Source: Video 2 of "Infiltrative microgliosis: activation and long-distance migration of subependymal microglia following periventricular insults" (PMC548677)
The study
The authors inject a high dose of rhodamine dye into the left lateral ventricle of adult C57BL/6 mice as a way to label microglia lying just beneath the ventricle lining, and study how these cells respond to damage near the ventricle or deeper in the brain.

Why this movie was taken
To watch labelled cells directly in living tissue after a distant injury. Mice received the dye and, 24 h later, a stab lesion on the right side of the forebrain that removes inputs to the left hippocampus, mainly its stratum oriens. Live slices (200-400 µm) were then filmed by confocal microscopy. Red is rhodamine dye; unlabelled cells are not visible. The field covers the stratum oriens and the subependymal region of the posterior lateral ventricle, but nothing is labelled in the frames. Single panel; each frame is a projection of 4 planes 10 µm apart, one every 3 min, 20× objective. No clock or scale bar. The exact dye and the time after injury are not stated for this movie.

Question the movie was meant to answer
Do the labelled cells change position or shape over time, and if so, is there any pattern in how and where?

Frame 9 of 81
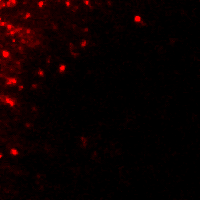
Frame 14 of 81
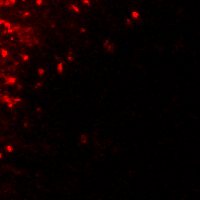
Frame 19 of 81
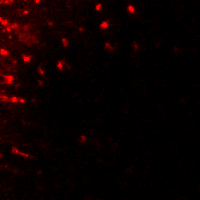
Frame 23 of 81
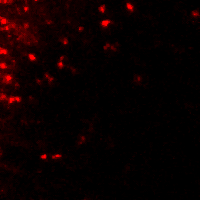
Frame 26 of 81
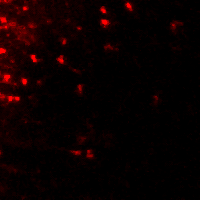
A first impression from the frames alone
Movers from both sides appear to settle in a common band. Seen: the early streak-like mover (by frame 14), the two upper-edge cells (by about frames 19-21), the solitary edge cell and the tandem swellings (by about frames 30-33) and the late dim cell (by frame 67) all stop at broadly similar distances from the crowd. Few go beyond. The fast dim cell that overshoots comes back by about two body widths after frame 30, and the entrant from the far side travels inward and stops on the outer flank of this zone. Inference: headings that the notes call variable may converge on a target layer, such as the most deafferented sublayer or an anatomical boundary. Some cells settle nearer the crowd, so this is a tendency in a small sample.

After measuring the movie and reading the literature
Migrating cells stop, but not in one band
Immune cells crawling from the ventricle wall into denervated brain tissue do stop in this movie, but the eight cells said to share a band rest at widely scattered distances, no more alike than chance would give; only the five longest runs end at similar depths, a hint found after the fact in one slice.

After a stab lesion that removes inputs from the opposite hippocampus, dye-filled microglia leave the ventricle wall and enter stratum oriens. The first reader proposed that movers from both sides settle in a common band, perhaps the most denervated sublayer. No layer marker or sham slice was filmed, so that cause cannot be tested. Whether the stops share a depth can be, and for the cells named they do not.

I followed 14 cells. The eight named ones rest at 29, 48, 55, 65, 100, 106, 119 and 123 px from the crowd. Under five definitions of the border they are no closer together than uniform placement gives (P 0.12-0.36), nor than the same runs in random directions (P 0.19-0.58). A band with spread up to 18 px would almost always have been detected. Three cells cross the depth where the upper cells stopped within four frames.

Parts of the description are right. One cell overshoots to 138 px and returns to 123; one enters from the far side and moves in from 144 to 100. Drift of roughly 5-7 px, mostly over by frame 37, is too small to produce either.

One result goes against me. The five longest runs, those two cells included, end between 100 and 123 px. That is tighter than uniform placement (P 0.003-0.02) and mostly tighter than random headings (P 0.013-0.052), but not than headings near those observed (P 0.09-0.23), nor after allowing for picking five of 14 (P 0.16-0.79). I picked this group after seeing the data. It is a hint only.

Time is shared better. Ten of 12 last fast steps come by frame 37, and untracked open-field motion falls from 3345 to 293-626 per ten frames while sharpness and brightness rise. Later stops tend to be deeper (5 of 6 against 0 of 6), but the rank correlation is weak (P 0.19-0.24). The slice is not simply dead, as one cell runs at frames 53-66. Ageing, light, or a burst after slicing are all untested.

The source paper plots five of these tracks with separate end points (Fig 4b) and shows cells dispersed through stratum oriens (Fig 3); it says nothing of a band or of the quiet period. Microglia gathering in an injured hippocampal layer (PMC3398896) and moving in intermittent long runs (PMC3082564) are known.

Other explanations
1. Time-dependent fall in migration (slice ageing, light, or a burst after slicing): about 45% as the reason stops look shared; compatible with the best explanation. For: 10 of 12 last fast steps by frame 37; open-field motion falls about 5-10 fold. Of 6 cells stopping before frame 30, 6 are at 67 px or less; of 6 stopping later, 5 are at 100 px or more (Fisher P = 0.015, post hoc). Against: the rank correlation of stop time with distance is weak (rho 0.37-0.40, P 0.19-0.24), crowd remodelling continues to about frame 50, and 1 late cell runs at frames 53-66. Cause untested.
2. Long-runners (5 of 14) converge on a depth of 100-123 px: about 15%. For and against as above; the entrant and overshooter reach it from the far side, which favours it.
3. All movers converge on one band (the reader's view): about 5%. 8 named cells scattered; power was sufficient.
4. Intermittent search walk (long runs, pauses): about 30%, overlapping 1. For: known in hippocampal slices (PMC3082564). Against: only 2 of 12 cells show a fast step after a gap of 5 frames or more. Step lengths not fitted.
5. Drift or focus artefact as the whole cause: under 5%. Drift 5-7 px against stops at 17-123 px.

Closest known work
PMC548677 (source, opened): same movie; five of the tracks plotted; stratum oriens as a whole is the target. Not there: stopping distances, and the fall in fast steps after about frame 37.
PMC3398896 (opened in part): microglia in NMDA-treated hippocampal slices migrate to and accumulate in the injured pyramidal layer over days. Same idea of gathering in an injured layer; there the layer is identified and controls are shown, here not.
PMC3082564 (opened in part): microglia in hippocampal slice cultures move by Lévy flights, many small steps and occasional long ones. Same intermittent style; no deafferenting lesion or ventricular origin.
Left as new: only the post hoc likeness in depth of 5 long runs. Searches showed nothing closer in titles and openings; coverage is openly licensed papers only.

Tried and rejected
1. Automatic linking of all peaks: identities swap at fast steps, so guided tracks were used.
2. Drift by phase correlation and slow-track average: same direction, sizes differ by a few px; some static-looking spots shift 8-15 px.
3. One border only: the late haze shrinks, so five borders were used.
4. Focus loss or bleaching as cause of the quiet period: rejected.
5. A first random-heading null kept only 55-125 draws; replaced by 20,000 per case.
6. Corrected on rechecking: six, not seven, cells stopped before frame 30, and the overshooter starts beyond 67 px, so three cells cross the upper cells' depth, not four.
7. No conversion to micrometres: no scale for this movie.

